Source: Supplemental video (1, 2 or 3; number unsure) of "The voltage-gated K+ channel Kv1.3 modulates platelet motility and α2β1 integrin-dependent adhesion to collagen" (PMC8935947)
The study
The authors compare platelets from wild-type mice and from mice lacking Kv1.3, a voltage-gated potassium channel of the platelet surface membrane, to find out what the channel does in platelet function, including adhesion, shape change and movement.

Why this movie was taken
It belongs to the motility experiments. Washed mouse platelets are put on a coverslip coated with collagen fibres (100 µg/mL), without flow, and recorded in real time on a confocal microscope with a 60x oil lens. The platelets were incubated with the membrane dye FM1-43, but the frames shown are greyscale and look like transmitted light, so brightness here should not be read as a marker. Single panel, 90 frames, 512 by 512 pixels. Platelets were exposed to collagen for 30 min; the frame interval is not stated, and no clock or scale bar is visible.

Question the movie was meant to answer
How do platelets behave, in shape and movement, when they meet collagen fibres under static conditions?

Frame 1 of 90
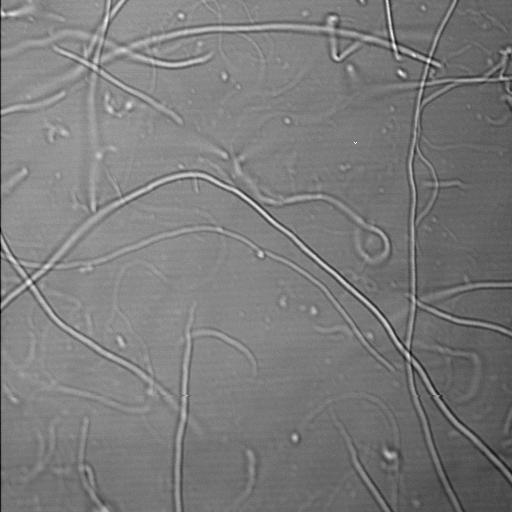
Fibrillar collagen is the trigger in this system: the matrix that vessel injury exposes, here laid on glass as long, curving and crossing fibres. Platelets settling onto it without flow should bind directly through integrin α2β1 and the receptor GPVI, with little need for the von Willebrand factor tethering that fast flow demands. From other work, GPVI signals through Syk and PLCγ2 to release stored calcium and open calcium entry; the calcium rise, with Rho-family GTPases, then drives the discoid platelet to round up, extend filopodia and lamellipodia, and pull on the fibre with actomyosin. Kv1.3 sets the resting membrane potential, and potassium leaving through it keeps the interior negative, sustaining the electrical drive for calcium entry (PMC8437091). The experiment asks whether losing it alters adhesion, shape change and movement; this clip's genotype is unknown.

At this moment the collagen appears unoccupied. The fibres run smooth and bare, with no spread cells or aggregates along them. A few small refractile bodies lie between fibres, and one sits on the thinner fibre running beside the long central one. They are only about as wide as the fibres themselves, so they are more likely collagen fragments or debris than platelets, though a single unlabelled frame cannot prove it. This looks like a baseline before adhesion.

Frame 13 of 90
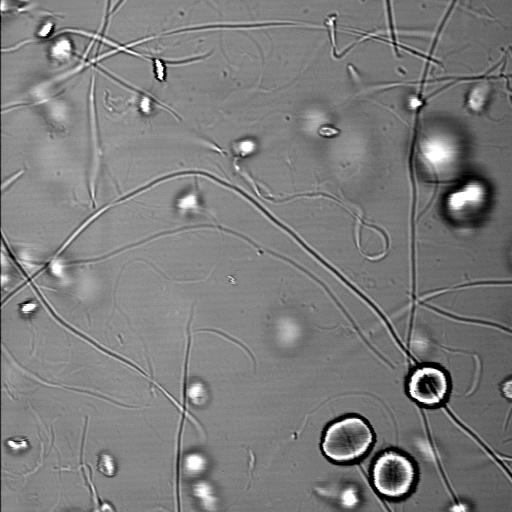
Blood cells are now settling out of suspension onto the collagen, and platelets are making their first loose contacts. Small refractile bodies, several times wider than the specks present at the start and some still blurred above the fibre plane, arrive in growing numbers; many are compact or lens-shaped, as expected of discoid platelets seen at different tilts. The fibre plane was out of focus for much of the early interval, so the very first contacts could have been missed. Several platelets lie on or beside fibres. One near a fibre end in the upper network wanders only about a body length while others come and go, suggesting a loose tether at most, perhaps through α2β1 or GPVI. No platelet has clearly extended filopodia or spread, so activation is not yet visible as shape change.

The much larger ring- and dumbbell-shaped cells are almost certainly red cells left over from washing: biconcave discs that land on edge and tip flat, as one does at the fibre crossing. That is passive settling, not platelet spreading.

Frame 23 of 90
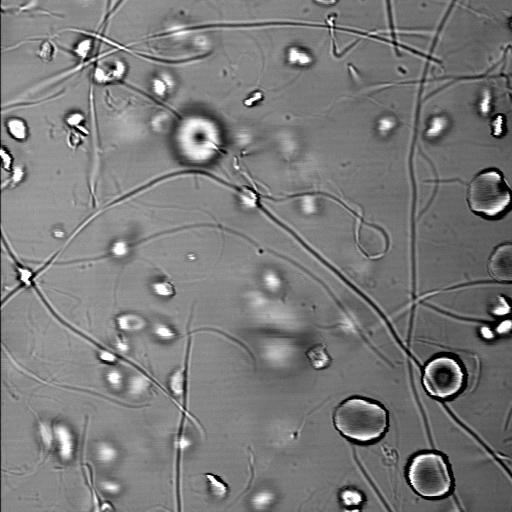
Platelet supply to the collagen is rising, but firm capture lags behind. Many more platelets now reach the fibre plane, yet most keep changing position and tilt. The best candidates for adhesion are two platelets that came to the left upright strand together and, from about frame 20, stayed side by side against it while others moved past. One platelet also meets the long central fibre where a thinner strand crosses and remains near it over the last frames, though it shifts and tilts. Another sits at the left fibre crossing, so far only briefly.

Elsewhere binding looks weak. A small group reaches a fibre fork, is resolved as about three bodies in contact, then shifts away along the branches. Its contacts are probably too brief or too few to hold, whether through α2β1 or GPVI; whether these platelets are truly aggregated or just lying together is unclear. The platelet that lingered near the upper fibre end has moved off. None shows clear filopodia or spreading.

Red cells flatten and slide the same way as the loose group, so much of this movement is probably residual fluid drift, not platelet motility.

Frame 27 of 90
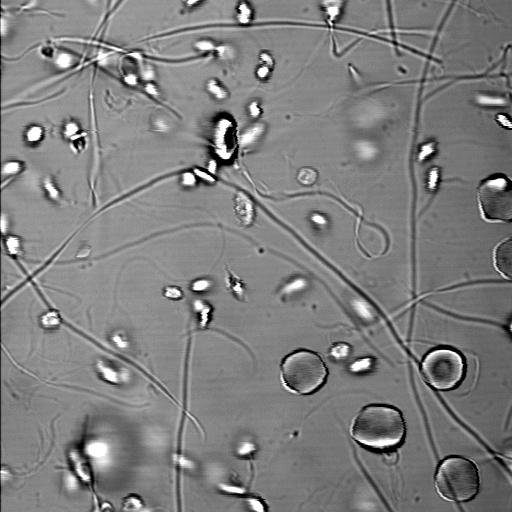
The first platelet to change from loose contact to a held, condensed form is at the far upper left. A pale, granular disc resting on a thin strand there became a small, dark, compact body by frame 26 and kept its place. Collagen signalling through GPVI and α2β1 to calcium and actomyosin would do this; tilting of the disc is the main alternative. Over the same frames the free end of a gently curved fibre bent toward this body, so it may already be pulling collagen, though a loose fibre settling could look similar.

The pair on the left upright strand stayed beside it while neighbours drifted, still partly bright. The platelet at the central fibre crossing turned thin, pale and granular, but it keeps shifting and varies between round and elongated, so it is probably a disc lying face-on, not a spreading cell. Below it, another platelet shows thin, forked extensions from a compact body, plausible filopodia, although it could be lying on a fine collagen strand.

Most platelets remain compact and mobile, so activation is uneven, as expected when each makes contact at a different time. The left fibre crossing is bare again, so its platelet was not firmly attached. Another red cell settled flat, a passive change.

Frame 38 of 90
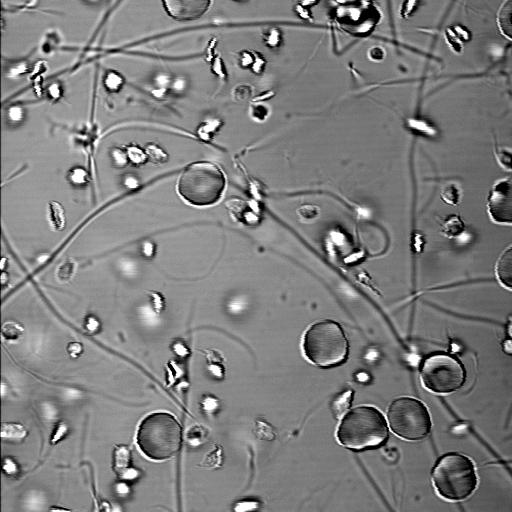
Durable platelet capture has begun at two places on the collagen, while most platelets still accumulate without being held. At the far upper left, the dark platelet stayed put, and the fibre whose free end had bent toward it became a straight line running from it within the first few frames. A platelet gripping the fibre, probably through α2β1, and drawing it in by actomyosin would explain this; a fibre settling to a new height is the alternative. On the left upright strand, the platelet pair closed onto the fibre early in the interval, turned dark, and became a knobbly, multi-lobed body. This fits firm binding through α2β1 and GPVI followed by cytoskeletal activation, though overlapping platelets could add lobes. A curved fibre meeting it came into focus; platelet traction could have moved it, but loose collagen settling is equally plausible.

Elsewhere contact is weak. The granular platelet at the central fibre slid away, and the fork-shaped one also left its place. Many mobile platelets are now pale and granular, probably discs lying face-on. Small groups settle and shift together, as below the central red cell when it tipped flat, so contact alone does not show aggregation. No broad lamellipodia or directed crawling is evident.

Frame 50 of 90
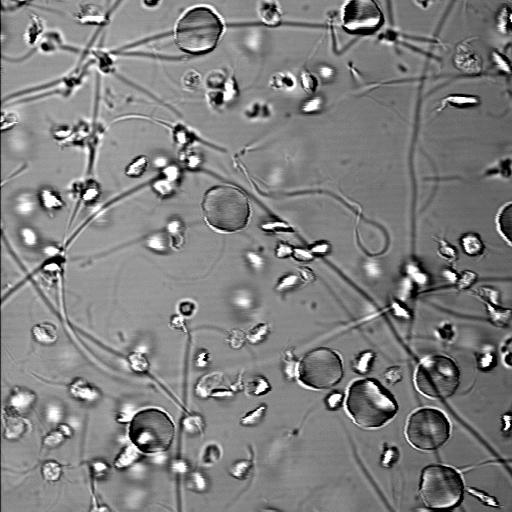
Captured platelets now condense on the collagen and appear to pull neighbouring fibres into shared nodes. Several conversions can be followed in place: a pale disc touched the left upright strand at about frame 41 and was a dark knot by frames 43 to 44, and two more at the upper-left junctions went from pale and round or lens-shaped to dark and knobbly by about frame 46. An abrupt switch to calcium-driven actomyosin contraction would fit, though tilting may contribute.

The collagen moved at the same sites. The free lower end of the upright strand swung toward the new knot and joined the long fibre, where a platelet or small cluster had arrived beside the left crossing. The long fibre then bent there, and a curved strand below bowed toward the same point. In fibrin, platelets likewise bend and kink attached fibres and gather them by pulling crosswise (PMC5668372). Fibres without such bodies, like the looped one and most of the right upright, kept their shape, so traction is favoured over loose settling, though shifts in fibre height may contribute.

Another dark body has held beneath the upper-right red cell. A cluster at the right fork is newer and still rearranging. Most platelets still drift, and none is clearly crawling or broadly spread.

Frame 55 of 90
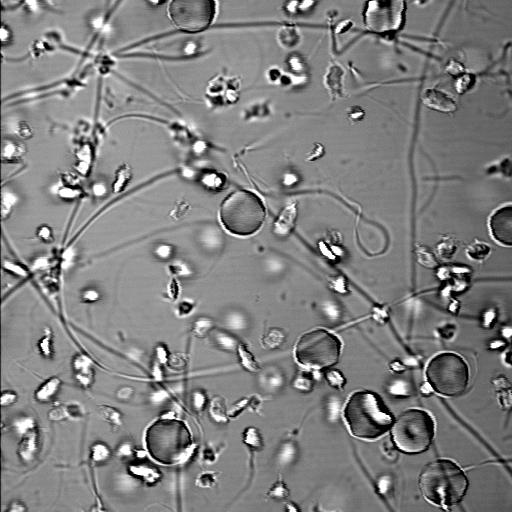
Firm platelet binding is spreading to a new collagen junction, with probable traction on the fibre there. Where the central fibre crosses the oblique one, a platelet or small cluster lodged early in the interval, then stayed while its outline became compact and star-like. At about the same time the oblique fibre sharpened, so it can now be followed leftward as one long curve to the strand below the left crossing. Platelets at either end may be drawing it taut, probably through actomyosin linked to α2β1, although simple settling into focus could look the same. The looped fibre stayed put.

Neighbouring platelets held less firmly: the group at the right fork regrouped and shifted along the right branch, leaving the fork nearly bare, so this looks like loose binding rather than crawling.

Dark, lobed bodies also hold position away from thick fibres, including a four-lobed rosette in the upper centre. They are probably activated or clustered platelets on finer collagen. Broad spreading is still absent.

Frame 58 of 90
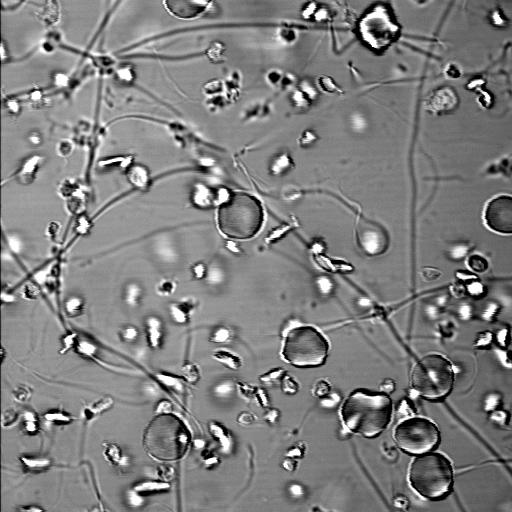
More platelets are locking onto collagen, and two seem to be remodelling where they sit. At the central-oblique crossing, the newly held platelet or cluster lost its refractile, star-like look and became a low, dark knot on the fibres. It probably flattened and tightened around them through calcium-driven actomyosin, although losing a loosely attached neighbour would look similar. On the long upper fibre, a pale, round platelet gave way to a dark, lobed knot that then held. The upper-centre rosette also looks broader and more lobed, through spreading, blebbing or recruitment.

Below the left crossing, the long sagging curve rose against the diagonal strand late in the interval, while its right arm near the central-oblique crossing began to lift too. Movement at both ends suggests that one long fibre is shifting as a whole, not that platelets are bundling two strands locally. Pulling at the platelet-bearing ends could take up its slack; release of a snag or a change in fibre height could also do it, and its middle is hard to follow.

The right-fork group keeps rearranging, and free platelets and red cells still shift, so I see no directed crawling.

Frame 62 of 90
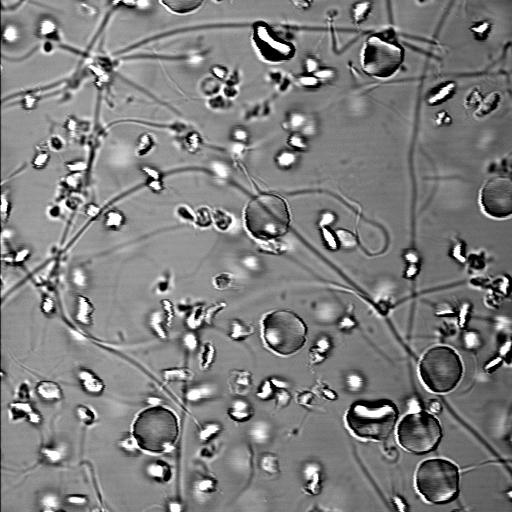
The platelet knot at the central-oblique crossing is probably now hauling collagen in. It held its place while the oblique fibre's left arm swung from below the knot to lie close against the central fibre, mostly in the first two frames; the central fibre then kinked slightly at the knot. The far left part of this fibre, below the left crossing, rose in the same frames and now lies clear of the diagonal strand. Since frame 56 its lowest point has climbed by about three-quarters of a red-cell diameter, so the whole fibre moved, not just one arm.

This fits platelets gripping the fibre near both ends, probably through α2β1, and taking in its slack by actomyosin contraction; in fibrin, such pulling shortens and kinks attached fibres (PMC5668372). Release of a strained or snagged fibre could also do it, since the red cell resting near it shifted at about the same time.

The upper-centre rosette now resolves into separate rounded bodies, favouring a platelet cluster or a blebbing cell over one flat, spreading cell. Platelets around the right fork still rearrange, with no directed crawling.

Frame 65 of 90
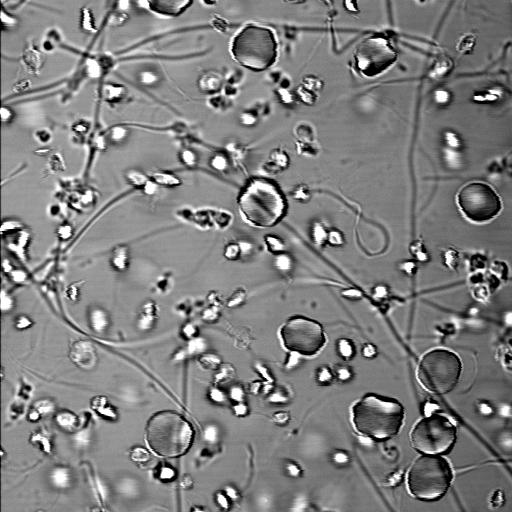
Small groups of platelets are now staying together on the collagen, probably as short aggregates. The row of three left of the central red cell has kept its place, closing from separate bodies into a compact spindle by the last frame. The dark group on the right branch has become a tighter, four-lobed cluster, and another lies bunched along the left upright strand. Activated αIIbβ3, bridged by fibrinogen or other ligand from platelet granules, with ADP and thromboxane recruiting neighbours, would explain this. Chance overlap or shared attachment to a fine fibre could look the same.

The knot at the central-oblique crossing stays put and the oblique fibre still lies close to the central one, so that rearrangement was not a brief flicker. Two new platelets lie beside the knot, too recently to count as captured. The upper-centre rosette also persists.

One pale, ragged body could be a flattened platelet, but similar ones drift, so I cannot call it spreading. Free platelets change place between frames, and red cells tip and shift, with no directed crawling.

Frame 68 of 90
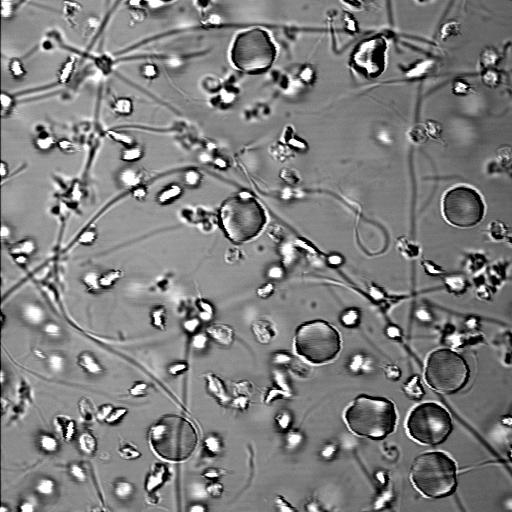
Captured platelets are now holding their collagen anchors while loosely attached neighbours come and go, so the adherent population is separating from the mobile one. At the central-oblique crossing, bright platelets resting on the knot shifted and left, exposing a low, dark body with a short arm continuous with the right branch. This fits firm binding and contraction around several fibres, although the arm was partly present before and may only have been uncovered. The upper-left junction likewise lost a bright visitor but kept its dark node and converging fibres.

The cluster on the left upright strand stayed put and became spikier, perhaps by extending filopodia or contracting, though rearranged lobes would look similar. The dark right-branch group persists. The spindle beside the central red cell no longer looks so compact: its visible lobes remain, but the red cell slid against it, so tightening into an aggregate is less certain.

New platelets dot the central fibre, too recently to count as captured. Broad spreading and directed crawling are still absent.

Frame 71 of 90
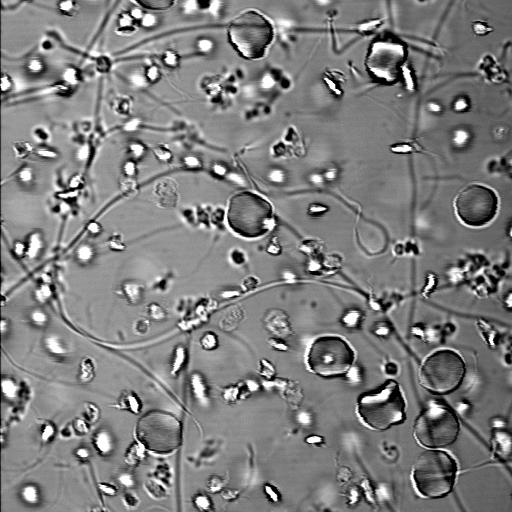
Platelet clusters holding the collagen at several points are probably drawing a long fibre down toward the glass. The oblique fibre's faint left portion sharpened progressively and can now be followed from the central knot, past a lobed platelet cluster at the head of the lower upright fibre, to the strand below the left crossing. Shortening actomyosin at these anchors could do this, but so could passive settling; the neighbouring looped fibre kept its shape.

Platelets also changed form where they sat. At a fibre end in the far upper right, two pale, round platelets lying together became one dark, lobed body within the interval without leaving the fibre. With no third cell seen joining, shape change or blebbing after collagen contact explains the added lobes better than recruitment, although a hidden arrival is possible. On the right upright strand, a granular body was likewise replaced by a row of dark lobes that then held.

The spindle beside the central red cell kept its row of lobes, so it is at least a stable group. Pale, granular platelets still come and go, and neither definite lamellipodia nor directed crawling is visible.

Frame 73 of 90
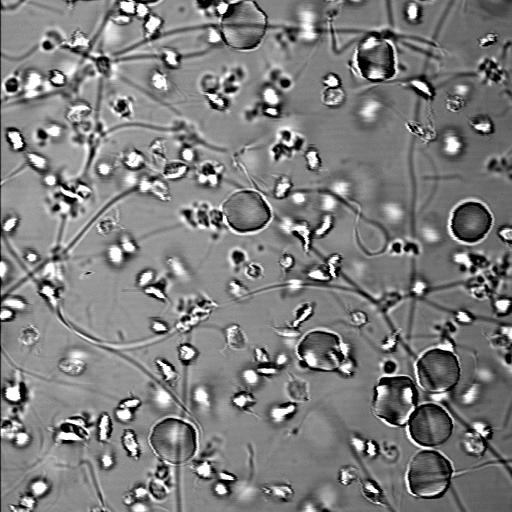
Adhesion is consolidating at existing sites while unattached platelets keep turning over. The contrast is clearest where a loose chain of platelets in the lower centre broke up within one frame, whereas the dark, lobed clusters nearby held their places. These clusters are probably held by α2β1 and GPVI on collagen, with activated αIIbβ3 perhaps joining neighbours. The upper-centre cluster beside the end of the fine forked strand lost its pale, granular partner by the last frame and now shows as a compact ring of dark lobes, through activation, recruitment or simple uncovering.

At the central-oblique crossing, a bright platelet left the knot, exposing the same low body where the fibres meet. The oblique fibre kept both ends and lost at most a little of its arch, so the anchored geometry is stable and any further pulling is slight. On the right branch, bright platelets now overlie the dark cluster, too recently to count as recruited.

The dented red cell slid and tipped against its neighbours, and free platelets show no directed crawling.

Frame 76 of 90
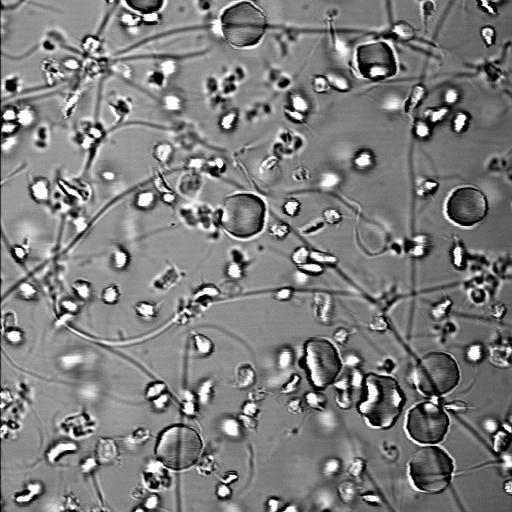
Anchored platelets appear to be condensing around collagen, while their tension probably straightens a fibre between two anchors. At the far upper right, a broad, lobed rosette tightened into a smaller, dark, spiky knot with fibres running into it. The knot at the central-oblique crossing also came to show a cleaner body with short projections as its neighbours left. Actomyosin contraction, with filopodia gripping the fibres through α2β1, would explain both, though lost neighbours or short collagen branches could contribute.

The oblique fibre kept its ends, at this knot and the cluster heading the lower upright fibre, while its arch flattened steadily from frame to frame and lost nearly half its height. This smooth change between fixed ends fits platelets pulling in slack better than a sudden release, although a gradual change in fibre height is not excluded.

Above the dented red cell, a smooth, dark, round body turned lobed without leaving its place, perhaps a platelet activating after capture. The right upright row held as a bright platelet landed on it. Bright platelets on the central fibre keep regrouping, so neither directed crawling nor broad spreading is evident.

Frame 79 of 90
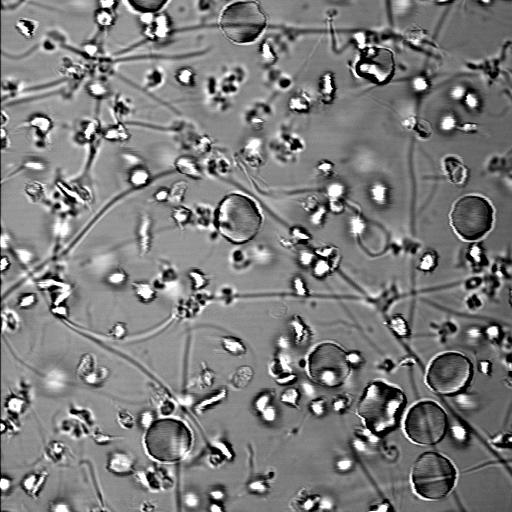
Contraction at the collagen anchors is probably still stretching the oblique fibre. Between the central knot and the cluster heading the lower upright fibre, the remaining arch kept flattening gradually, though more slowly than before, and is now almost straight. Beyond that cluster, the same fibre stays slack and curved, so the pull appears confined to the span between two platelet-bearing anchors, as expected if actomyosin shortens against α2β1 grips. This strengthens the earlier traction reading, although settling toward the glass is not fully excluded.

A dark, lobed platelet now sits on the stretched fibre beside the left anchor, where it appeared early and held: probable new capture, or uncovering as a bright platelet left. The right upright row lost its bright visitor but kept its lobes, so that landing was not recruitment.

The small lobed bodies below the right branch and above the dented red cell kept their places, while bright platelets around them scattered. One red cell tipped flat, a passive change. I see no directed crawling or broad lamellipodia.

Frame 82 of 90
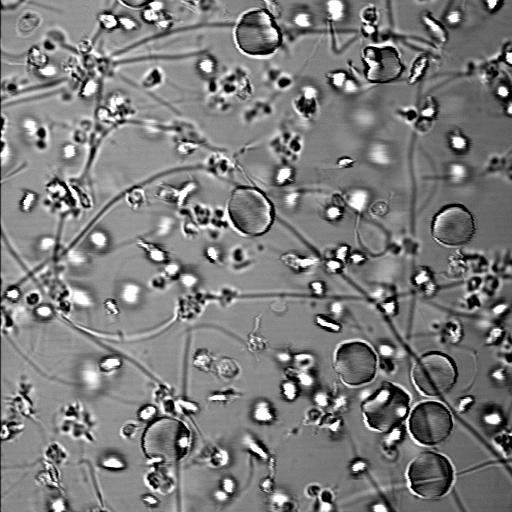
The traction on the oblique fibre has probably levelled off, while collagen on the left is being drawn together at another platelet site. Between its two platelet-bearing anchors the oblique fibre stays nearly straight, and its left portion is still slack, as expected if contraction is now holding tension. The dark, lobed platelet beside the left anchor also held.

Higher up, the top of the left upright strand leaned progressively toward the neighbouring fibre, and the two now meet in one bend beneath a platelet cluster. Actomyosin pulling through α2β1 would do this, though departing platelets may have uncovered part of the join.

The row beside the central red cell shows more lobes mainly because that cell slid away, so this is not clear recruitment. By the looped fibre, a pale platelet now bears fine, radiating spikes, possibly filopodia, but its attachment is unproven. A bright platelet has reached the central knot, but bright bodies had shifted back and forth along that fibre, so this is not evidence of directed crawling.

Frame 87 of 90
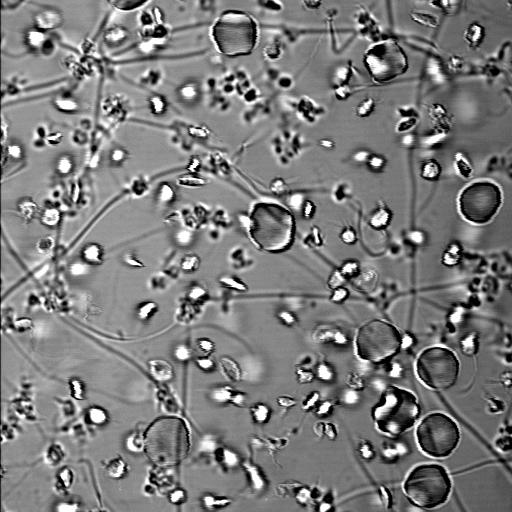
Platelet capture is still adding new collagen anchors late in the movie. On the long arched fibre right of the left crossing, a pale, granular round platelet stayed close to its place and became a small, dark, lobed knot early in the interval, then held. Since its position changed little, this fits calcium-driven cytoskeletal contraction after binding, although tilting or a departing neighbour could contribute. A similar dark knot now holds at the upper end of the looped fibre. As it settled there, the twisted neck of the loop just below opened into a smoother curve, the first change in that fibre's shape, so this platelet is probably already tugging on it; bright platelets leaving the neck may have uncovered part of the change.

Existing anchors look stable. The oblique fibre stays nearly straight between its platelet-bearing ends and slack beyond them, consistent with tension being maintained without further visible pulling. Clusters in the upper centre and left lost bright visitors but kept their dark lobes, so uncovering can mimic growth.

The pale, spiky platelet beside the loop left its place, so its apparent filopodia had not secured it. Red cells slid and tipped passively; free platelets still show no directed crawling or broad spreading.

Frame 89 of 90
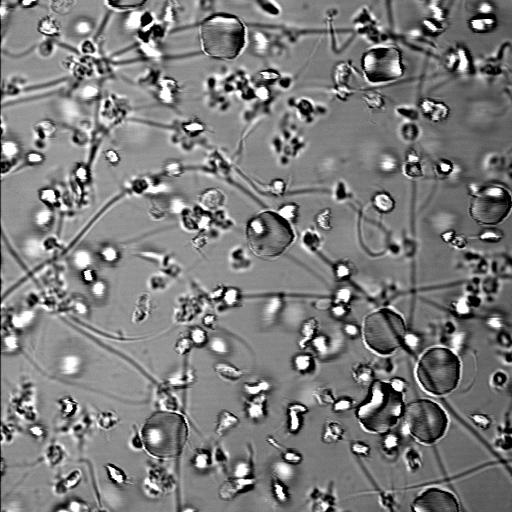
Platelets are probably still converting from loosely held to contracted, anchored cells as the recording ends. Just above the left crossing, a pale, round platelet on the upright strand became a small, dark knot within one frame and held its place. On the central fibre beside the sliding red cell, a bright body likewise gave way to a dark, star-shaped one that persisted. This repeats the change seen earlier on the arched fibre, and fits calcium-driven actomyosin contraction after α2β1 and GPVI engage collagen. Tilting or loss of a bright neighbour remains possible, and two frames are little proof of lasting capture.

Older anchors, including the arched-fibre knot and the one above the loop, stayed put, and the oblique fibre remains straight between its platelet-bearing ends and slack beyond, so tension appears maintained. Bright platelets near the central knot regrouped and a pale one there disappeared, showing weak binding. Overall, these platelets grip and probably pull collagen, without definite crawling or broad spreading; with genotype unknown, this cannot be assigned to Kv1.3.

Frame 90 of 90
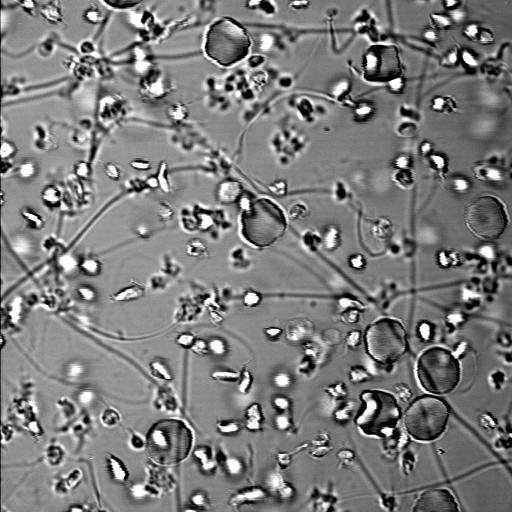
The adherent platelets end the recording still holding their collagen anchors, while loosely bound neighbours are exchanged around them. On the central fibre, the star-shaped knot beside the red cell lasts another frame even as that cell slides away, so its capture is more convincing. The bright bodies farther down the fibre left or shifted, exposing bare collagen rather than new anchors. The knots above the left crossing, on the arched fibre and above the loop also persist. The oblique fibre stays straight between its anchors and slack beyond, consistent with actomyosin tension being maintained through α2β1.

In the upper centre, the fine forked strand suddenly appears as a long arch ending among bright platelets. They may have pulled it down, but one frame cannot separate traction from a loose fibre settling into view.

Two bodies in the lower centre are now joined by a thin strand, either a platelet tether or fine collagen. I see no definite crawling or broad spreading, and without the genotype Kv1.3's role stays open.

